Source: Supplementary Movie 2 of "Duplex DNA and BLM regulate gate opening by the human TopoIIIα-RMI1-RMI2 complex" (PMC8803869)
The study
The authors use dual-trap optical tweezers with wide-field fluorescence, in a multi-channel flow cell, to probe how purified TRR opens a gate in single-stranded (ss)DNA and interacts with a second DNA molecule. There are no cells.

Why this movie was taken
One lambda-phage ssDNA (about 48.5 kilobases) is tethered between two optically trapped beads (4.6 µm), coated with TRR, incubated with relaxed circular double-stranded (ds)DNA plasmid (pBR322, 4,361 bp), then moved to high-salt buffer (500 mM NaCl), used to induce TRR to unbind. Buffer flow is applied in alternating directions along the tether axis. The single greyscale channel shows the intercalator dye SYBR Gold, which stains DNA; TRR is not shown. No clock or scale bar is visible in the supplied frames, and the frame interval is not given. Pixel size is stated only for a sister movie (135 nm) and may apply here.

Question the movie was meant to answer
In high salt, is dsDNA signal present along the tether, and how, if at all, does its distribution respond to flow?

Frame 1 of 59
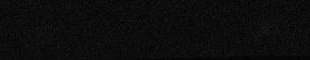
TRR is a human type IA topoisomerase complex, purified here and loaded onto one lambda ssDNA held between two trapped beads. From work on this enzyme family, TopoIIIα cuts a single strand with its active-site tyrosine, stays covalently attached to one end, and holds the other so that the break forms a protein-bridged gate. Another DNA can pass through before the strand is resealed, while RMI1 and RMI2 stabilise the complex and tune the gate.

The tether's ends are fixed to beads and the plasmid is a closed circle. If TRR passed plasmid dsDNA through the cut tether and resealed it, the ring would encircle the ssDNA. High salt weakens protein-DNA contacts, so a plasmid held only by TRR should be lost as TRR unbinds, whereas a threaded ring should stay and slide with flow. Plasmid held by surviving TRR should stay put.

At this moment no plasmid can be identified: SYBR Gold signal is near background, with no resolvable spot or continuous line between two very faint patches, visible only after strong brightening. These patches are probably near the beads, but could be weak DNA signal or compression noise. Illumination may not yet be on, so this darkness does not show that dsDNA is absent.

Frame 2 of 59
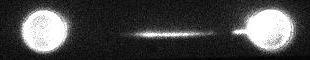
The tether now carries DNA that SYBR Gold can detect: a streak lies along its axis between the beads, and a separate short segment touches one bead, with dark stretches on either side of the streak. Both beads are now bright too, so frame 1 was most likely dark because it was unlit, not because dsDNA was absent, and its two faint patches match the bead positions.

Using the bead rims as a 4.6 µm ruler, the streak is about 12 µm long on a tether of roughly 25 µm. One pBR322 ring has a contour of roughly 1.5 µm, so a single stationary plasmid cannot span it. Several plasmids may lie along the tether, or one or more may be sliding and blurring during the exposure, which the tapered ends would fit. Stained secondary structure in the ssDNA is another possibility. The bead-side segment could be plasmid pushed there by flow, or DNA fixed at the bead. One frame cannot separate threaded rings from plasmids held by remaining TRR; the response to flow reversal should.

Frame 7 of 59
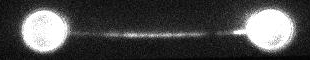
The DNA on the tether is mobile in high salt: over these frames it moves along the axis toward the bead without the attached segment instead of staying put. Its leading edge advances steadily at a little over 1 µm per frame, about 6 µm in all, and a faint trail already reaches that bead by frame 5. The midpoint of the DNA shifts the same way by about 2 µm. The opposite tail first extends toward the other bead, then thins again, leaving a gap by frames 6–7.

Spreading added to a net drift suggests several plasmids moving independently, probably by diffusion plus weak flow, as threaded rings could. Plasmids held firmly at fixed sites by TRR fit less well, although TRR that slides, or flow shifting a slack ssDNA tether, could also move signal. Bead spacing does not change, so the beads are not stretching the tether. The core dims mainly because the DNA spreads out, since the total along the tether falls much less than the peak; slight bleaching or loss may add to it.

The bead-side segment barely changes, favouring DNA fixed or trapped there. Flow direction is not shown, so reversal remains the test.

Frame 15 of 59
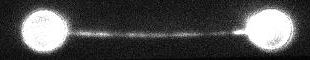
The DNA keeps drifting along the ssDNA toward the bead without the attached segment, while its parts spread unevenly. Signal in the stretch next to that bead rises by about two-thirds between frames 8 and 15, and the midpoint of the DNA shifts about 2 µm that way. One patch forms on that side (frame 10), then shifts roughly 2 µm closer to the bead by frames 14–15. Another patch, past the middle, stays within about 2 µm of its place and fades slightly. Faint signal also fills the former gap toward the other bead by frame 10, thinning again later.

A net drift with some parts lagging or moving back fits several plasmids diffusing along the ssDNA under a weak push, as threaded rings could. A strong flow should sweep them together against one bead, and no such compact pile-up appears. The differing movements also weaken two earlier alternatives: stained ssDNA hairpins, which should keep their sites, and a slack tether shifting as a whole. Plasmids carried by sliding TRR remain possible.

The total signal along the tether hardly changes, so the dimmer core reflects spreading and little DNA is being lost. The bead-side segment stays fixed. No clear flow reversal is seen yet.

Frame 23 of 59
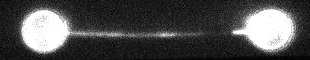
The DNA keeps exchanging position along the tether without leaving it, and its drift toward the bead lacking the fixed segment continues more slowly. The sparse quarter beside the fixed segment loses roughly half its signal between frames 15 and 23, although the midpoint of the DNA moves only about 0.5 µm. Signal builds up within about 1 µm of the segment-free bead (frames 17–20), then thins there by frames 22–23. DNA that reaches this end therefore does not pile up or stick, and probably wanders back along the strand. Nearer the middle, patches separate and blur from frame to frame, and one compact bright spot stands out in frame 23, perhaps plasmids briefly overlapping or one moving less during the exposure.

This fits several threaded rings diffusing on the ssDNA under a weak push, with the bead as a physical stop that slows further net movement. Sliding TRR carrying plasmid is not excluded, but continued retention in high salt makes a TRR-only attachment somewhat less likely; elapsed time is unknown. The sparse stretch beside the fixed segment fills only faintly and intermittently, so the bias toward the opposite bead persists. No sweep reveals a flow reversal, so the decisive test is still missing.

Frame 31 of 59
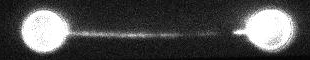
The plasmid DNA is still creeping along the ssDNA toward the bead without the fixed segment, and is still held in high salt. The stretch just past mid-tether loses about a quarter of its signal between frames 24 and 31, while the stretch before the middle gains. The compact spot near the middle disperses by the next frame, which favours brief overlap or a pause over a stable clump, such as plasmids bridged by TRR. Signal brightens close to the segment-free bead in several frames (26, 27, 29), but by frame 30 the brighter DNA lies farther along the tether. DNA reaching that end is therefore not captured there.

Faint signal extends into the sparse side in several frames, yet beside the fixed segment the tether stays nearly empty. Several threaded rings diffusing against a bead stop under a weak flow bias would gather gradually like this; a local obstacle on the ssDNA is another possibility for the empty end. No obvious loss of DNA accompanies the redistribution, so threading still fits best, although salt-resistant, sliding TRR could look similar. No coordinated sweep yet shows a response to flow reversal.

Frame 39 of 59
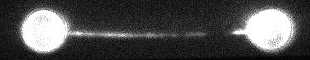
The plasmid DNA stays on the ssDNA in high salt and keeps shuffling, and its slow gathering toward the bead lacking the fixed segment has nearly levelled off. It remains densest from that bead to about mid-tether, while its sparse edge fluctuates: it pulls back by frame 36, a very faint trail nearly reaches the fixed segment in frame 38, and a clearer end lies about 3.5 µm short of it in frame 39. That trail, though near noise, weakens the idea of a permanent obstacle there.

A bright patch about 5.5 µm from the opposite bead in frame 38 is less distinct by frame 39, again favouring brief overlap over a stable clump.

A graded, fluctuating spread that gathered slowly and then levelled off is what thermal diffusion against a bead stop under a very weak bias would give. If the rings are free to slide, each probably feels only about a femtonewton or less, so any flow is probably very slow. Threading still fits best, but sliding TRR is not excluded, and no flow-reversal response is visible.

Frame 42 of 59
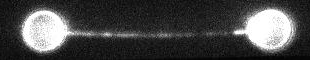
The plasmid DNA now spreads over nearly the whole ssDNA tether, and the sparse end is occupied more consistently than before. From frame 39, when its edge lay about 3.5 µm short of the fixed segment, faint DNA extends to within about 1 µm by frame 40, fades near its end in frame 41, and almost joins the segment in frame 42. The quarter of the tether beside the segment holds about 12% of the DNA signal in frame 40 and 10% in frame 42, against 7% in frame 39. This is clearer than the near-noise trail of frame 38, so a permanent obstacle there is now unlikely.

The whole line and the bead glow are dimmer in frame 42, so weaker light explains part of the dimming near the other bead, but the DNA's share has also shifted slightly toward the segment. A partial shift without a coordinated sweep fits threaded rings diffusing as the weak bias relaxes. It could also be the start of a flow reversal, but it barely exceeds earlier fluctuations. A bright spot about 6 µm from the segment-free bead persists close to one place through frames 40–42; it could be overlapping rings or a plasmid slowed by remaining TRR. DNA is still retained in high salt, favouring threading without proving it.

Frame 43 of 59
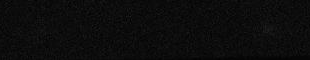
The state of the plasmid DNA cannot be read here, because illumination has almost certainly been cut. Both beads go dark along with the tether between frames 42 and 43, whereas TRR unbinding, plasmid loss or a broken ssDNA would remove the line but leave two bright beads. Only very faint patches survive at the two bead positions, clearer at the bead with the fixed segment, as in the dark first frame, so both beads are probably still trapped; whether the tether is intact cannot be seen.

The light may have been shuttered while flow was changed, or to limit photodamage. From other work, excited intercalating dyes can nick DNA: one nick would break the ssDNA tether, while a plasmid ring would stay closed unless both strands were cut nearby. The dark gap may also be a join between recordings, so its length is unknown. When light returns, DNA still on the tether but displaced together would point to a flow response; until then, threading is neither strengthened nor weakened.

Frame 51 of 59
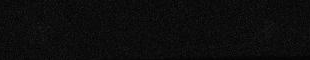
The plasmid DNA and its ssDNA tether stay unreadable throughout this interval, so no movement, loss or flow response can be assigned to them. Faint patches recur at both bead positions, near the noise but with no clear change in spacing, so both beads are probably still trapped. It does not show that the ssDNA is intact, because each trap would hold its bead even after the tether broke.

Darkness lasting at least nine frames fits a deliberate shutter better than a brief join between clips, perhaps while flow is changed. Unlit DNA is also spared further dye-driven nicking. Meanwhile, TRR can keep unbinding in 500 mM NaCl, and threaded rings would keep diffusing along an intact tether. Plasmids held only by TRR should become fewer, so DNA still present when light returns would favour threading, and a shared displacement would point to flow.

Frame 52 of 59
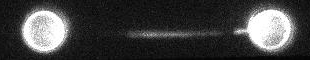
The ssDNA tether is intact, and it has kept DNA in high salt through the dark interval. With illumination back, a streak about 12 µm long again lies in line between the two beads. The DNA has shifted as a population: in frame 42 it covered nearly the whole tether, but it has now cleared almost 8 µm next to the bead without the fixed segment and ends about 2 µm short of that segment, its midpoint displaced by about 5 µm.

This displacement exceeds the earlier shuffling and clears the end that was usually densest, so flow toward the segment-bearing bead probably acted while the light was off. Freely sliding threaded rings would respond this way, and plasmids fixed in place by TRR would not. Yet the DNA tapers toward the segment rather than piling up there, so the push may have been brief, or may still be under way. The layout resembles frame 2, which suggests that flow had pushed the DNA the same way before the movie began, and the length of the dark gap is unknown. Sliding TRR also remains possible, because the move itself was unseen.

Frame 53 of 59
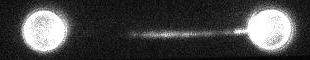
The plasmid DNA is moving along the ssDNA as a population toward the segment-bearing bead, still held in high salt. Its trailing edge, midpoint and leading edge all shift that way by about 1 µm between frames 52 and 53, so the whole spread travels together. The gap beside the fixed segment fills with faint signal, and almost 8 µm next to the opposite bead stays clear. A shared shift of this kind is what flow dragging mobile rings would give, and it is less likely from diffusion alone, which should move individual rings both ways. The push is modest, since no dense pile-up forms at the segment. The line also looks brighter, but the bead glow rises too, so fuller illumination explains at least part of that.

The gap's closing again argues against a fixed block beside the segment. The direction agrees with the displacement inferred during the dark interval, so flow toward the segment-bearing bead now looks more likely. One frame-to-frame step is still short evidence, flow itself is not marked, and plasmids carried by sliding TRR could move the same way. Mobile, retained DNA still favours threading.

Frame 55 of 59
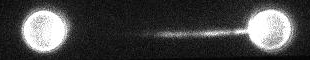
The plasmid DNA keeps shifting along the ssDNA toward the segment-bearing bead, as a population pushed by flow should. The trailing edge retreats over the two frames by about 2–2.5 µm, leaving only a very faint trail, and the midpoint moves nearly 3 µm. The densest DNA moves from near mid-tether to about 5 µm from that bead. A narrow gap reopens beside the fixed segment in frame 54, then fills by frame 55 as the DNA there brightens. The total along the tether hardly changes, so DNA is moving rather than being lost behind and gained ahead.

This drift is opposite to the one after frame 2 and at least as fast, a little over 1 µm per frame, so a flow reversal around the dark interval is now the best reading. Rings threaded on the ssDNA would slide this way while staying attached, whereas plasmids held at fixed sites by TRR would not. A dimmer patch remains behind, so the rings probably still diffuse individually against a modest push. Sliding TRR is not excluded, and flow itself is not shown.

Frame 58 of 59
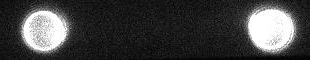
The ssDNA tether has probably broken, ending the plasmid DNA's slide along it. In frame 56 the DNA still edges toward the segment-bearing bead: its trailing end retreats about 0.5–1 µm, leaving a faint trail, and it is now densest within about 5 µm of that bead. In frame 57 the midpoint hardly moves further. This continues the modest, flow-like push while DNA stays attached in high salt, as threaded rings would, and the bead then stops it.

The line dims by about a third in frame 57, together with the bead-side segment and without widening, and is entirely gone by frame 58. Both beads stay bright, so the light was not cut this time. Plasmids released one by one by TRR should vanish in pieces, and rings slipping off an intact strand would be blocked by the beads. A single cut, perhaps dye-driven, part-way through the exposure of frame 57 would explain the shared dimming. The segment-bearing bead and its glow brighten clearly in frame 58, mostly on the side facing away from the tether, while the other bead changes little. The freed strand and its DNA have therefore probably recoiled onto that bead or been carried past it by flow, as expected if the break lay nearer the opposite bead.

The bead-side segment vanishes too, so it probably depended on the taut tether rather than being fixed independently to the bead, as I suggested earlier.

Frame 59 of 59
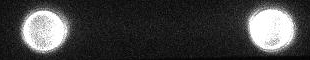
No DNA returns between the beads, while both stay lit and trapped. A second dark frame in a row makes flicker or momentary defocus a poor explanation and strengthens the reading that the ssDNA tether broke. The segment-bearing bead keeps its extra brightness, again mainly on the side facing away from the former tether, and the opposite bead does not gain it. This lasting, one-sided gain supports the view that the freed DNA now sits on or just behind that bead, instead of having drifted off, although the bead is too bright for its amount to be measured.

Across the movie, plasmid-like DNA stayed on the ssDNA in 500 mM NaCl, drifted toward the bead without the segment before the dark interval, and moved the other way after it. Losing the line all at once with the tether fits rings topologically linked to that strand, as expected if TRR had opened it, passed dsDNA through and resealed it. Salt-resistant, sliding TRR would be lost the same way, and flow is never shown, so threading is the best-supported reading but is not proven here.

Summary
TRR, a human type IA topoisomerase complex, can cut one DNA strand, hold both ends as a protein gate and reseal it. A plasmid passed through the tethered ssDNA would become a ring threaded on that strand, and should outlast TRR unbinding and slide.

No clock is visible, so times are frame numbers. Frame 1 is unlit. From frame 2 SYBR Gold-stained DNA lies along the roughly 25 µm tether in 500 mM NaCl. It drifts toward the bead without the bright attached segment, quickly at first (to frame 7) and then slowly, its midpoint moving a further 3–4 µm by frame 39 while individual patches shuffle. In frames 40–42 it spreads back slightly. The field is dark in frames 43–51. At frame 52 the DNA has cleared almost 8 µm beside the segment-free bead, and through frame 56 it moves as a population toward the segment-bearing bead at about 1 µm per frame. The line dims as a whole in frame 57 and is gone by frames 58–59 while both beads stay lit and the segment-bearing bead brightens, so the ssDNA probably broke and recoiled onto that bead or was carried past it. Threading of several plasmids fits best.

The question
Largely answered. Stained DNA is clearly present along the tether in high salt whenever the tether can be read (frames 2–42 and 52–57). Its distribution is mobile: it drifts toward one bead in frames 2–39, is found displaced toward the other by frame 52, and keeps moving that way to frame 56. Flow is known to have been applied in alternating directions along the tether, and this reversal of drift is what mobile rings should show. However, the flow direction at each frame is not marked, the largest shift happened unseen, and the DNA gathers toward a bead without forming a compact pile-up. The movie argues against plasmids fixed in place. It does not directly show the DNA to be plasmid or exclude sliding, salt-resistant TRR.

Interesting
The DNA gathers gradually toward one bead yet stays spread over many micrometres (frames 8–39). Several rings may diffuse in single file against weak drag. Moderately sure of mobility, unsure of ring number. Test: load single labelled plasmids, track them at calibrated flow speeds, then linearise them with a restriction enzyme; threaded rings should fall off.

A spot about 6 µm from the segment-free bead persists through frames 40–42, whereas the frame 23 spot near mid-tether dispersed within a frame. It could be a plasmid slowed by remaining TRR or ssDNA structure, or rings overlapping. Low confidence. Test: image labelled TRR alongside plasmid, and vary salt and tension.

The tether DNA and the bead-side segment vanish together (frames 57–58), and the segment-bearing bead brightens mainly on its far side, as if the freed DNA were retained there. Dye-driven nicking, failed attachment at the opposite bead or an open TRR gate losing one end could each explain this; the segment might be residual duplex or trapped plasmid. Loss of the line is certain, its cause is not. Test: record force during the loss, and compare tether lifetimes across light doses and with catalytically dead TRR.

